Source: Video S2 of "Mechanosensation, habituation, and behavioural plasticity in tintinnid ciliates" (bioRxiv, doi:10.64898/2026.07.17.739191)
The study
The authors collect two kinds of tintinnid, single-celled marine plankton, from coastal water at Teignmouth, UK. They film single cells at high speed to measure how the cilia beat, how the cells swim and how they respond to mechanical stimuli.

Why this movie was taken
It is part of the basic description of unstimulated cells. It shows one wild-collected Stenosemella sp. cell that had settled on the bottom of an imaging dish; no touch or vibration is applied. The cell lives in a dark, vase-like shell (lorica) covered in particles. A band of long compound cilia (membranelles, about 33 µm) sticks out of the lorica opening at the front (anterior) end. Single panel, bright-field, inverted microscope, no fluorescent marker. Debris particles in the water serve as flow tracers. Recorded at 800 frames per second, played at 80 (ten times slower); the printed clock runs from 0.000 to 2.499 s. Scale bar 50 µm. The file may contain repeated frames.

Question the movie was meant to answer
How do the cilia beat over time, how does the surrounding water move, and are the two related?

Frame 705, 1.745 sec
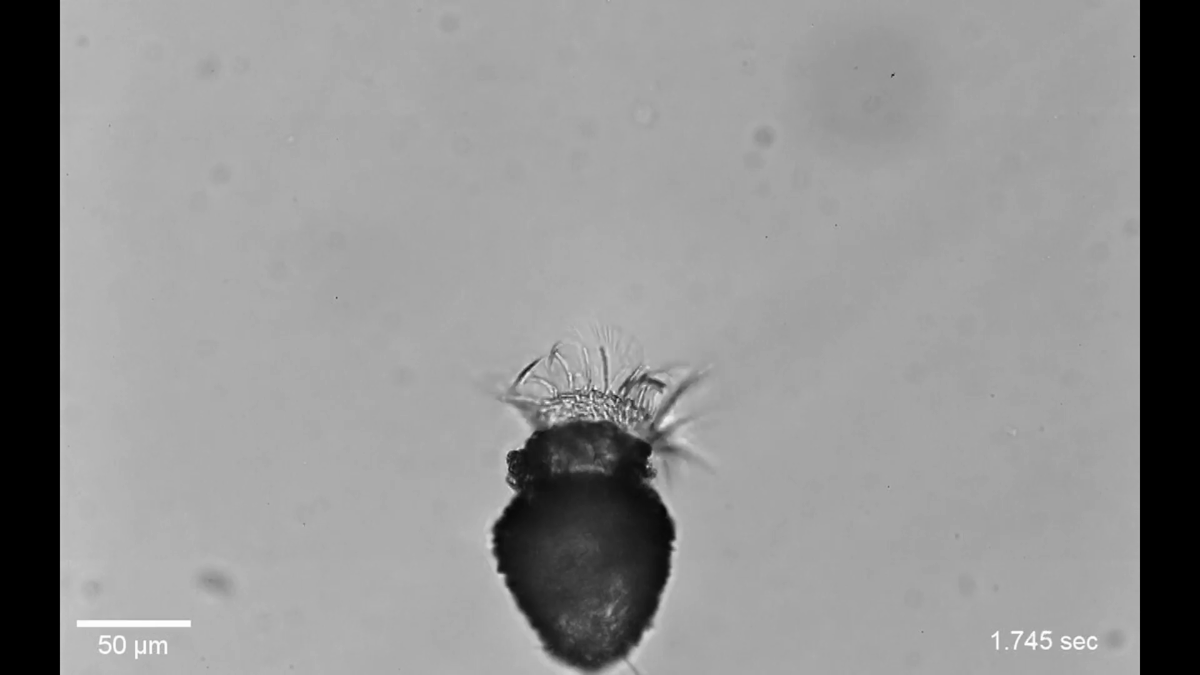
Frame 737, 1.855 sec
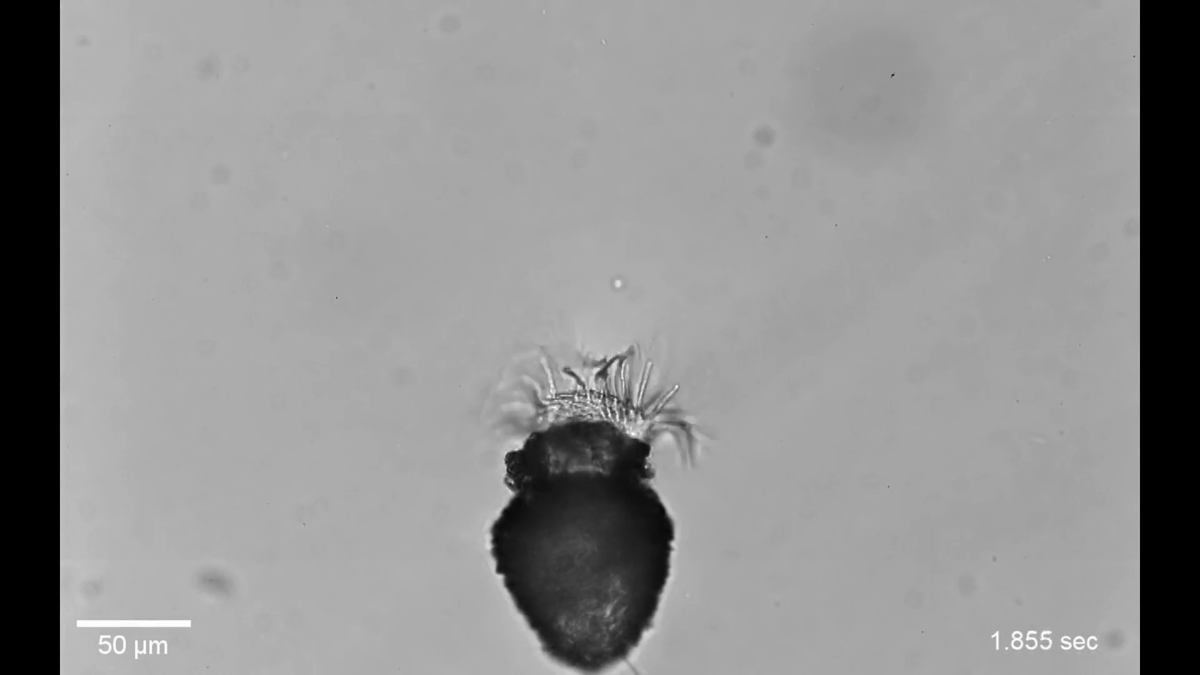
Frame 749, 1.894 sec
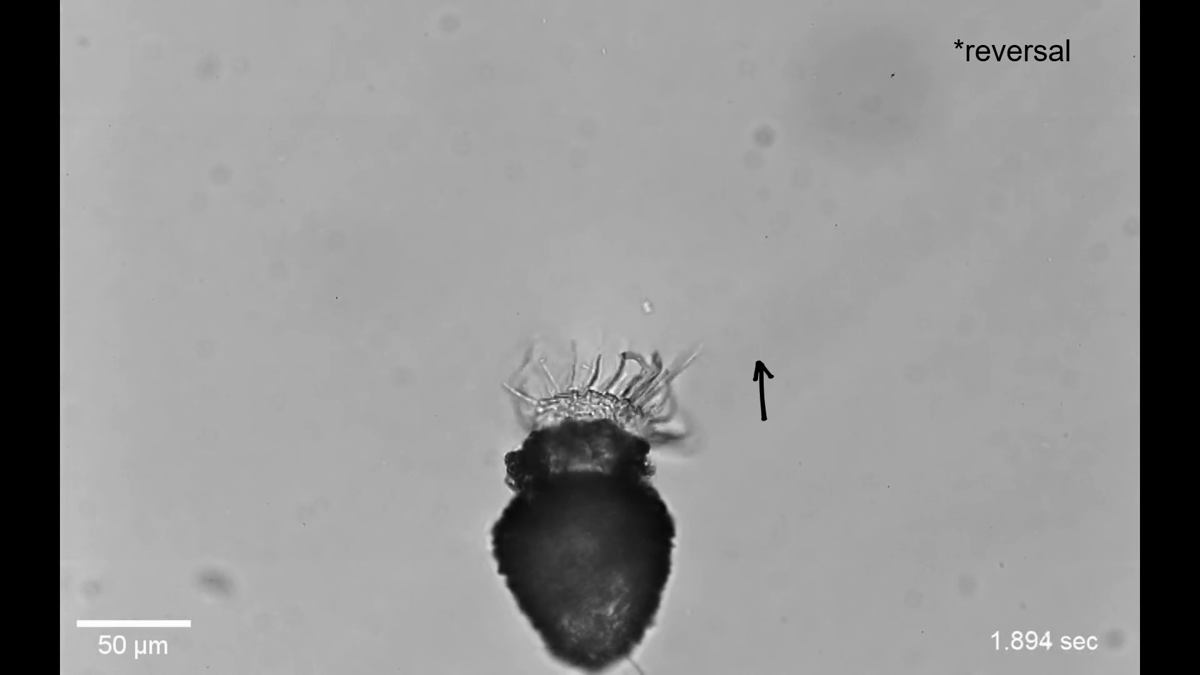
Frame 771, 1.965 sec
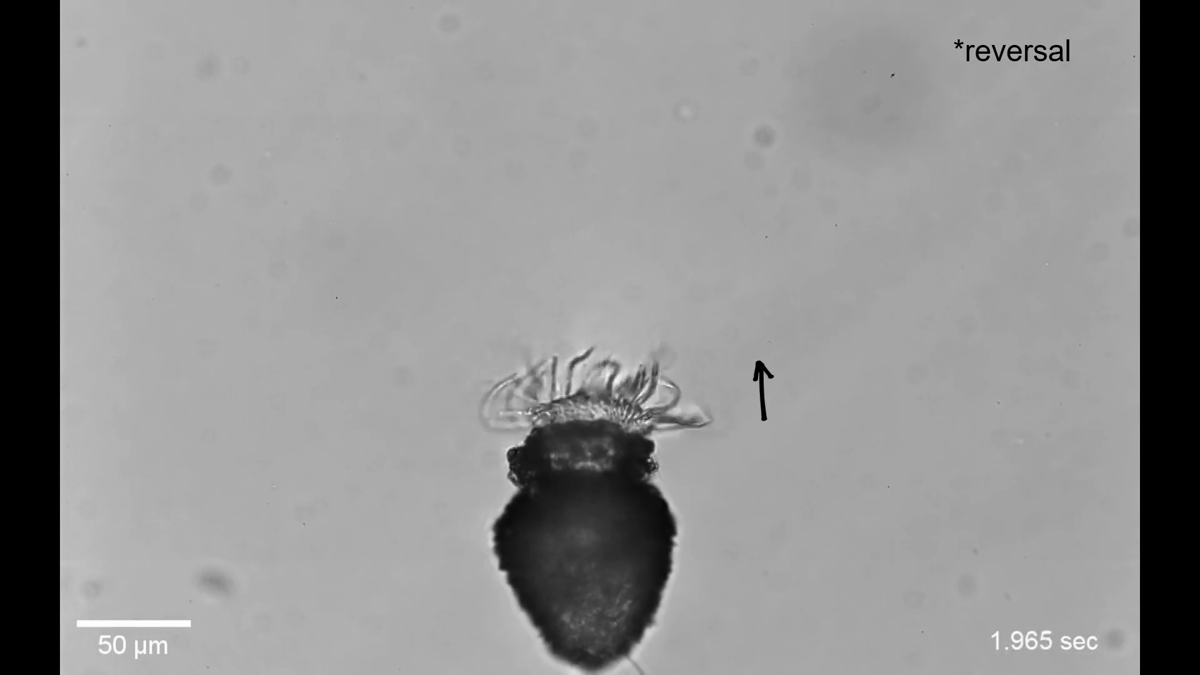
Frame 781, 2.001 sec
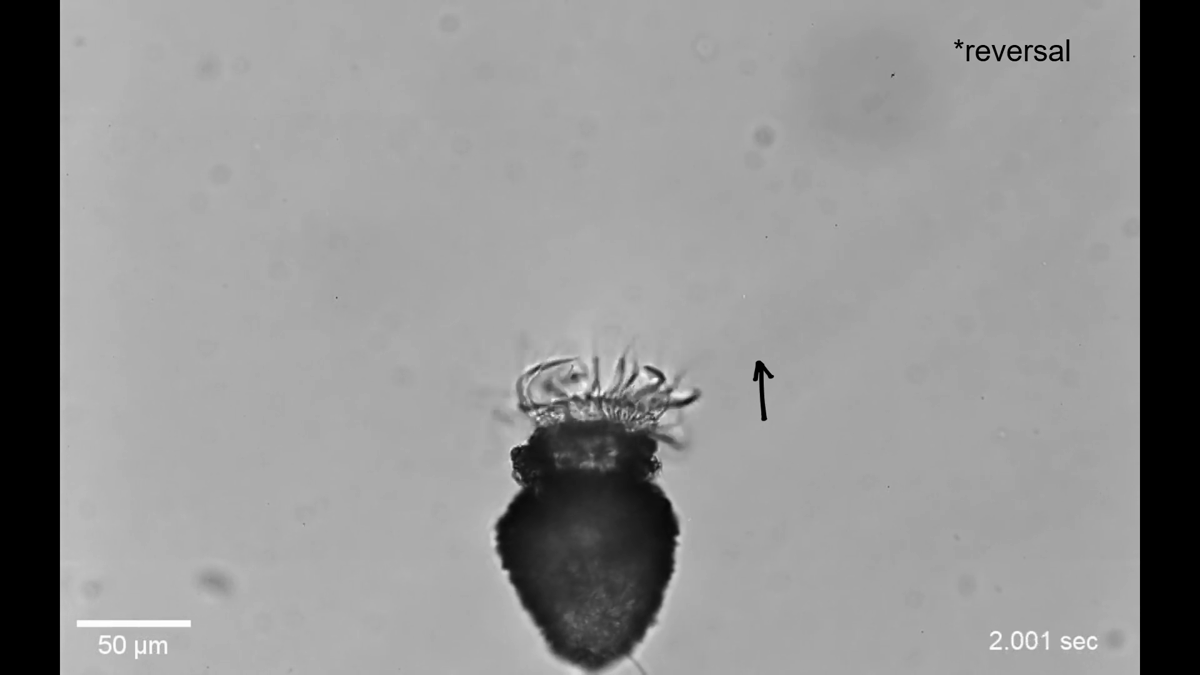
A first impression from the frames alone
An unstimulated reversal starts as one particle reaches the ring, suggesting contact-triggered particle rejection. Seen: a conspicuous particle rides the inflow almost along the cell axis, nearly stalls about 10 µm from the nearest visible blade tips, and the whole circulation switches within milliseconds. The particle is then expelled forward. Nobody applied a stimulus. Another tracer came near the ring around 1.07-1.13 s, curved outward and provoked no reversal, so proximity alone may not suffice. Known: ciliates can respond to mechanical contact with calcium-linked ciliary reversal. Inference: the feeding current may deliver its own mechanical stimulus, with contact at the tips of the membranelles, or fluid strain just ahead of the particle, triggering a brief rejection jet. One event cannot exclude a spontaneous reversal that happened to coincide.

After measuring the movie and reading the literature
Drifting speck reaches cilia just before reversal
In one untouched tintinnid, the one filmed reversal of the ciliary beat began within about 15 milliseconds of a roughly 3-micrometre speck, carried by the cell's own feeding current, reaching the zone swept by the cilia; whether the speck caused it is untested, and five other tracked specks came comparably near without any reversal.

The key tests cannot be run here. Only one of the five reversals in the 15 s recording is in this movie, contact needs the missing frames and depth, and there is no particle-free control. The one specificity test available went against a simple proximity rule: of six tracked particles that came within 10 um of the front of the ciliary zone, one was followed by reversal and five were not.

Tintinnids draw water in with a ring of large compound cilia and can briefly reverse the beat, pushing water away. The first reader saw a reversal begin as a debris particle arrived. That sequence is real. The particle, about 2.8 um across, rides the current in near the axis, comes into focus by the ciliary tips, slows to 0.2 mm/s for one interval, and in the next decoded frame has moved away at 1.3 mm/s. The shell recoils between 1.880 and 1.887 s, an independent sign of reversed thrust; a stationary spot stays still, and there are no duplicate frames. Beat shape agrees less sharply: it is normal at 1.873 s, and at 1.887 s only the left side has passed its baseline 99th percentile, with the middle and right following at 1.893 s.

The 10 um gap is to the bold blades. Faint splayed tips leave about 4-7 um in projection, and the particle is inside the area swept by tips in earlier beats. Contact is seen in no decoded frame.

For a causal link: this was the most contrasty particle near the ring, and in the one touch scored in Video S4 a Stenosemella reversed within one decoded step, about 20 ms, of the probe reaching its tips. The paper reports reversal before the probe reaches the cell body. Against: any inbound particle must turn when the flow reverses; other tracers at the edge of the ciliary zone caused nothing; reversals recur in this cell without a stimulus; and beat irregularity on one side rose from 1.6 s, when the particle was far off, before settling. Video S1 is uninformative because beads are always near the cilia. I put contact-triggered reversal at about 50% and coincidence at about 45%.

The mechanism would not be new: the paper, citing earlier work, says that particle contact triggers reversal and that reversals eject unsuitable particles. It does not link this reversal to a particle; Figs 1 and S1 use tracers only to map flow. What is left is one unremarked coincidence in one cell, worth checking against the other four reversals at the full 800 frames/s.

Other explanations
1) Spontaneous reversal catching an inbound particle (about 45%). FOR: the paper shows unstimulated reversals recurring, five in 15 s. Any inbound particle turns round when the flow does, so 'turning point = reversal' is automatic. 5 of 6 near tracks gave no reversal; other tracers at the edge of the ciliary zone gave none. Right-side beat irregularity rose from 1.6 to 1.82 s (10.0-12.1 against 7.0-8.3 earlier), starting while the particle was still roughly 95 um from the ring, though it had returned to 8.8 by 1.82-1.877 s. AGAINST: tracked particles were within 10 um of the front envelope in 11 of 283 decoded frames (4 of 283 at contrast >=6, event included; 38 of 283 within 20 um). This is an underestimate, because particles inside the envelope were masked, and it is post hoc.
2) Sensing of fluid strain ahead of contact (under 5%). FOR: a visible gap in every decoded frame. AGAINST: a passive 3 um particle disturbs the flow little beside beating cilia (inference); frames are missing.
3) Dish vibration (under 3%): stationary spot and lorica were quiet.
4) Splice or duplicate frames: excluded.

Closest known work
Nearest opened: the source preprint 10.64898/2026.07.17.739191. Same: touch-evoked whole-band reversal in this genus, and particle contact named as a known trigger with ejection of particles as its function. Differs: a controlled probe is used, and this movie's reversal is not linked to a particle. Left as new: one unremarked coincidence, in one cell.
Cited there, not opened and not found by search: Echevarria, Wolfe and Taylor 2016 (Favella, spontaneous and contact-induced reversals); Stoecker et al. 1995 (particle capture by Favella); Wandel and Holzman 2022; Jiang and Buskey 2024. They may already contain such events on film.
PMC7384128 (Schmidingerella oral ultrastructure; searched for reversal, rejection, particle): no behavioural equivalent in the passages returned.
PMC3751302 (pilidium) and PMC6189993 (Vorticella): abstracts only, no match in the parts seen.

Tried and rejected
First tracer linking gave false tracks along a mask edge; replaced by an envelope mask. First envelope calculation ran out of memory; redone on a crop. Unregistered beat novelty was affected by lorica sway; redone after registration. Right-side-first onset: the middle and right rise at 745, but inside baseline 99th percentiles, so not claimed. Beat shape as a sharp onset clock: at 747 only the left side passes its 99th percentile (15.0 against 14.9), so the lorica jerk is used instead. The backward dip at 749 is not treated as a second contact; beat-period unsteadiness is enough. Video S1: 3 or more beads (mean 7.0) within 1-10 um of the cilia in 90 of 90 pre-reversal frames, so nearness of 1 um beads in projection does not suffice in that Schmidingerella cell. A size threshold was not tested: focus and size are confounded in contrast.

